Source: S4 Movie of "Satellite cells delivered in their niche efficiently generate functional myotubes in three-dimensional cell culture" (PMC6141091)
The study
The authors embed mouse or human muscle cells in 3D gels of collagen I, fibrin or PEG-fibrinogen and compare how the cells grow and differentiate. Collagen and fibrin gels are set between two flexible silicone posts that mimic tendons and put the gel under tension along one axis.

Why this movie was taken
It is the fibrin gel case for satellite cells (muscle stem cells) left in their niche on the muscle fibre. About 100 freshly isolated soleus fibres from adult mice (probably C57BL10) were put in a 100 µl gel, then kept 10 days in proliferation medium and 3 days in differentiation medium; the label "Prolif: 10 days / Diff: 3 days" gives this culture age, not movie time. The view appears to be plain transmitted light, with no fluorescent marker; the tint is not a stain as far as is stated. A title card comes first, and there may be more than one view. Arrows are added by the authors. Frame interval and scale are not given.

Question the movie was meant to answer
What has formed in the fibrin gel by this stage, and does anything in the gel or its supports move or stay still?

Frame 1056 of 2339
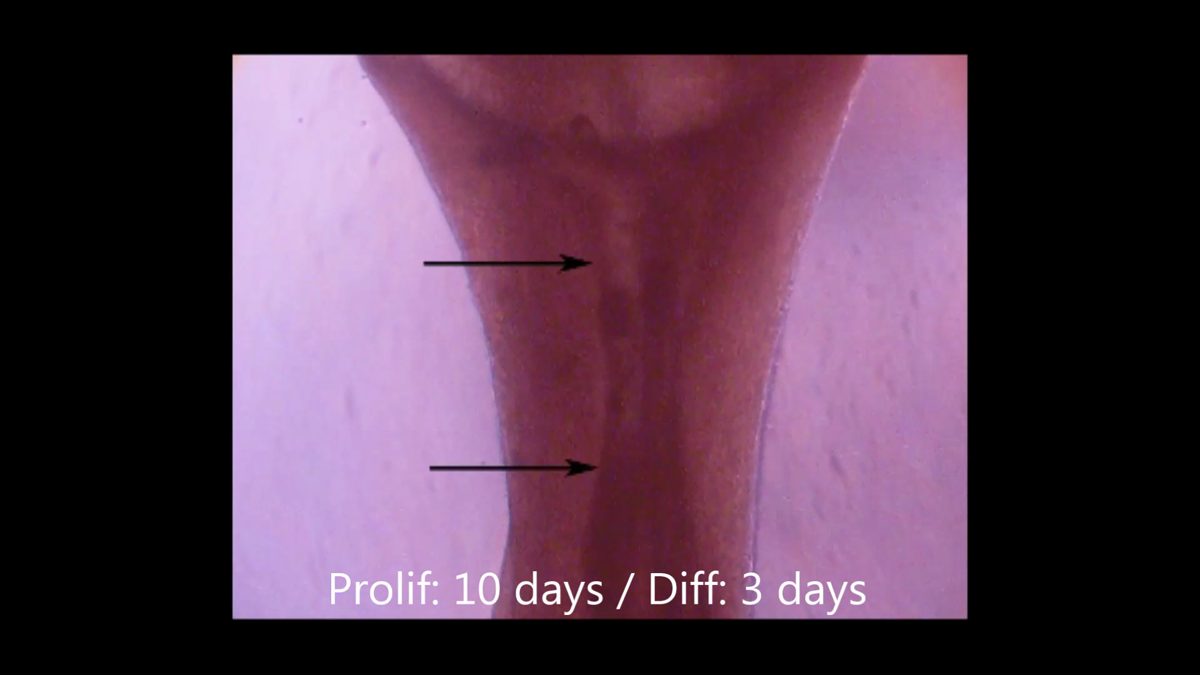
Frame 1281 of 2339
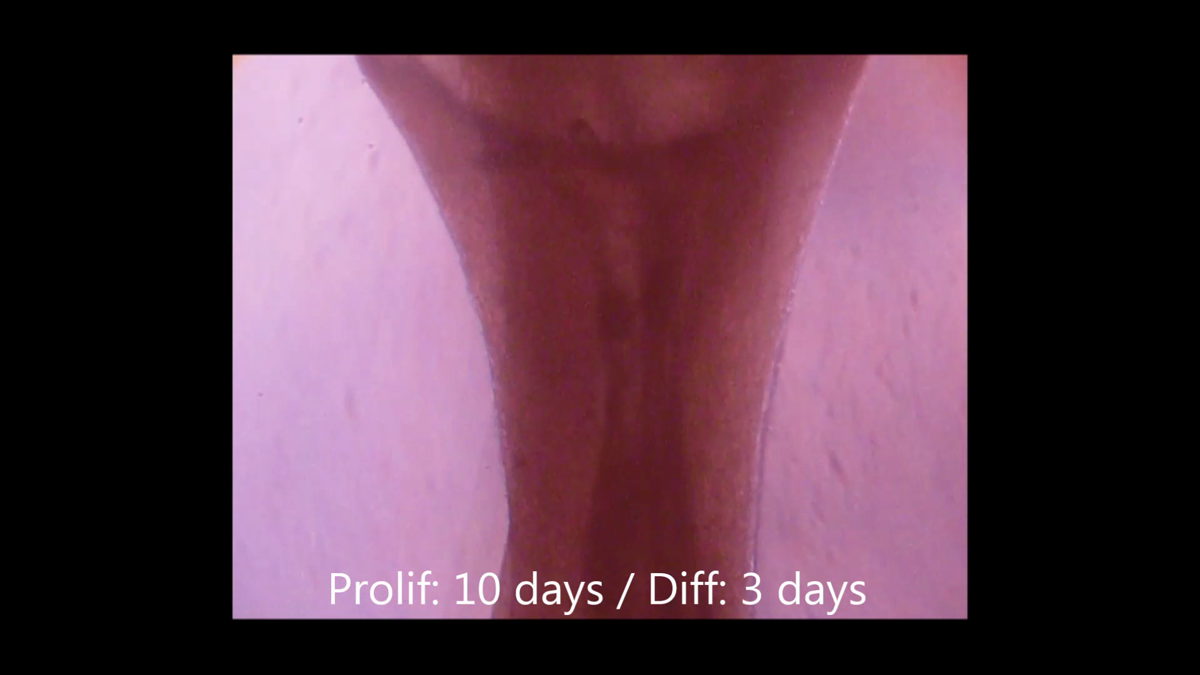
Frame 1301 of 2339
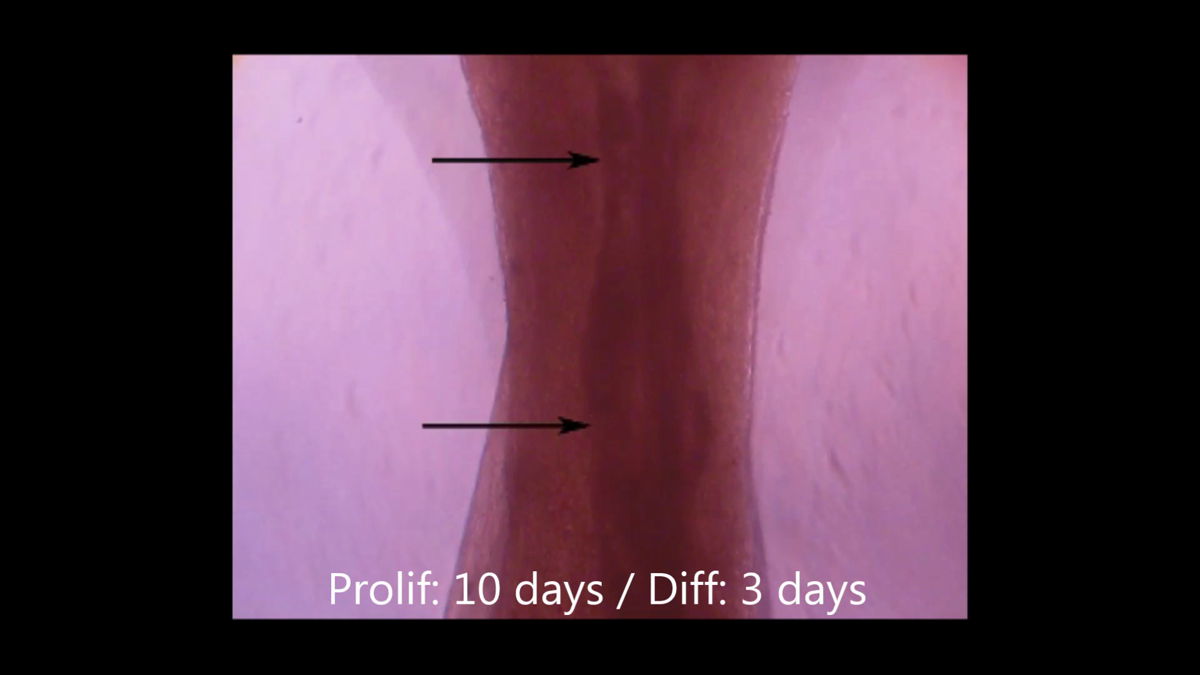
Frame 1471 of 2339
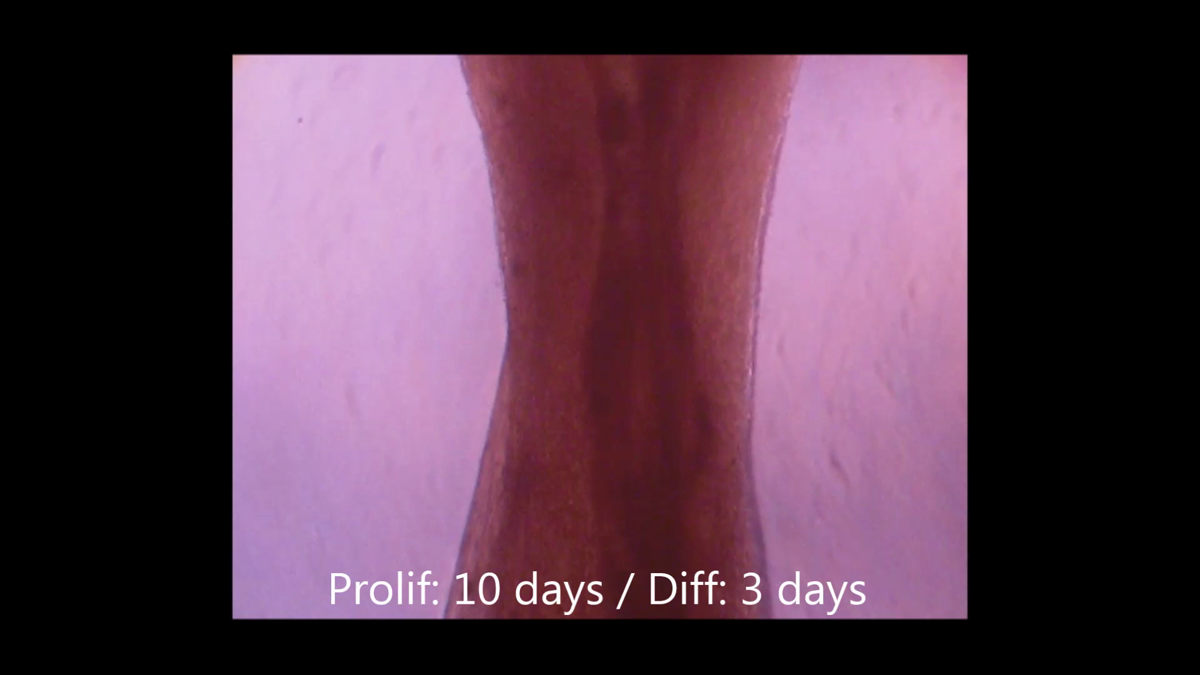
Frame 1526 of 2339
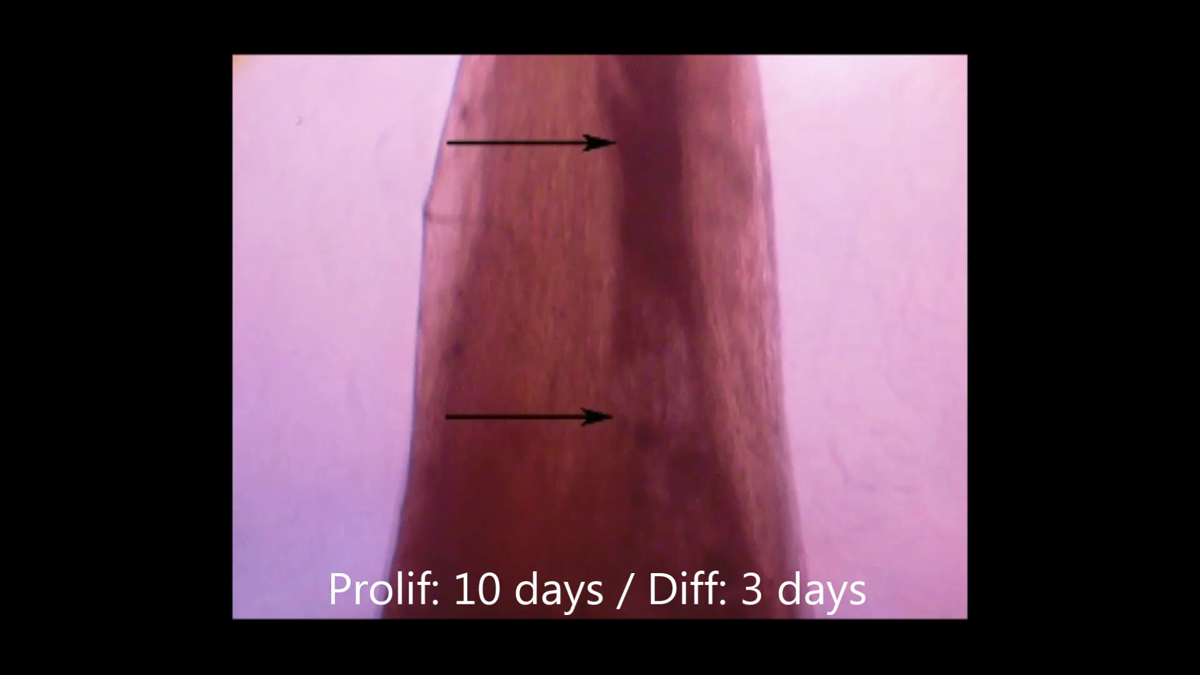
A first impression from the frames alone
Shortening is concentrated between the post rim and a nearly motionless waist close to that same rim. Seen: the knob on the rim and the pale seam tug toward the waist and recoil about ten times, while the kink and core at the waist barely move. Waist and rim fit in one field, so the waist lies near this anchorage. Inference: the short segment between them must itself shorten. My earlier idea of a mid-length balance point weakens if the waist is far off-centre. The neck could instead be a stiff, compacted or isometrically loaded segment. The notes did not consider that a post shaken from outside would also move most at the rim, with motion dying away inward. The one-sided, irregular pulls argue against that.

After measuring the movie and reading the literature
Gel shortening continues past the narrow waist
In one lab-grown muscle strip, twitches pull the post end toward a nearly still waist, but in most of them tissue just beyond the waist also pulls back toward it, so the shortening does not stop there.

Untested first: no myosin inhibitor, no cell-free gel, and no view of this strip with both posts. The cause of the motion is therefore inferred. The other-post view did not support the reading when counted.

The movie shows a fibrin gel grown from mouse muscle fibres between silicone posts. The first reader saw the rim of one post tug toward a narrow waist that barely moved, and inferred that shortening is concentrated between them.

The observation is there. In 7 rim pulls above 1.5 px, the kink at the waist moves less than half as far in 6, and the core and right tissue at its level in all 7. Background is still and traces are skewed toward the waist. The kink moves 0.7-1.6 px, so it is slow but not fixed.

The interpretation is only partly right. The segment next to the rim does shorten, by 0.66-0.89% in the largest twitches. But beyond the waist, tissue moves back toward it in 7 of 9 twitches on the right and 5 of 9 in the core, with 0 of 9 in the background. Shortening just past the waist is 0.97% (0.72-1.21), no less than before it. In the next field down, 7 of 7 pulls go toward the waist and grow with distance from it. So shortening is not confined to the stretch between rim and waist.

Several results go against a simple picture. The left edge reverses in only 1 of 9 twitches. Strain flattens near the waist on the left and in the core, and the neck does not widen, so a locally stiff part remains possible. The next field moves about twice as far on the right as on the left, which suggests bending. In the other-post view peaks go both ways, 3 toward the waist and 8 away. Full length is unknown, so 'off-centre' is likely but not shown.

In other movies, two-ended convergence occurs in 15 of 15 events in S1, a contracting gel, and in none in S2, a gel that does not contract (largest 0.04 px). S3 cannot test it.

The simplest account, at about 75%, is ordinary contraction of a strip held by flexible posts. The paper reports contraction but, in the passages and figures examined, no strain map. Uneven regional shortening is known in cardiac strips (PMC10965069). What is left is a modest example from one gel, sampled every fourth frame, without scale or frame interval.

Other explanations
1. Post shaken from outside, motion dying inward. Against: sign reversal on the right (7 of 9), still background (0 of 9), traces skewed toward the waist at the rim (+0.99), 0.04 px at most in S2. For: both-way motion in the other-post view leaves passive rocking possible there; two posts squeezed together could give reversal. No cell-free or blocked gel. About 7%.

2. Stiff, compacted or isometric neck. For: little left-edge motion below the kink (1 of 9), flattened strain near the waist (local slopes -0.0007 and -0.0005 versus -0.002 to -0.003 elsewhere), and neck width that does not grow (-0.11 and -0.19 per rim px, weak r). Against: right-side strain stays high through the waist. About 30% as a local, one-sided contribution, compatible with the main account.

3. Bending or rotation of the strip. For: left-right differences and sideways motion of the right side. Against: rim patches across the width agree (3.1-3.7 px). About 20% as a contribution.

4. Tracking artefact. Low core texture and the caption limit lower rows; some right-hand background patches overlap the gel edge and move. About 5% for the rim result, 10% for the reversal.

5. Null at mid-length. Not excluded, since full length is unknown.

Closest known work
Nearest: PMC10965069 (opened), MicroBundleCompute: regional displacement and strain in 24 movies of beating cardiac microbundles, consistently heterogeneous. Same: uneven shortening of an engineered strip from plain movies. Differs: cardiac, no waist or null claim in the passages read.

PMC9662801 (opened): cardiac microtissues between posts, contractile strain -1.4% and -1.9%, regions measured separately. Same order of strain.

PMC3197640 (opened): fibrin heart tissue on silicone posts; both ends tracked, force from post deflection. No regional map in the passages read.

PMC9009597, PMC12895230, PMC11888419, PMC13492994: search openings only.

Left as new: a measured example in a skeletal fibrin gel seeded with muscle fibres, with motion reversing near a waist. One gel.

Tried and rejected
Whole-frame differences miss the twitches. Stage shake: rejected by still background. Width change near the rim: mostly a tapered outline sliding, not bulging. Joining fields to the far post: unreliable matches. Principal-component signs in s3, s4 and F: ambiguous or stage moves. S2 close-ups contain uniform stage shifts, so only its whole-gel window after frame 523 is the negative. 'Other post pulled mainly inward': withdrawn after counting (3 toward, 8 away). Frames 997-1064 and 1301-1348 were left out because of arrows or fades.

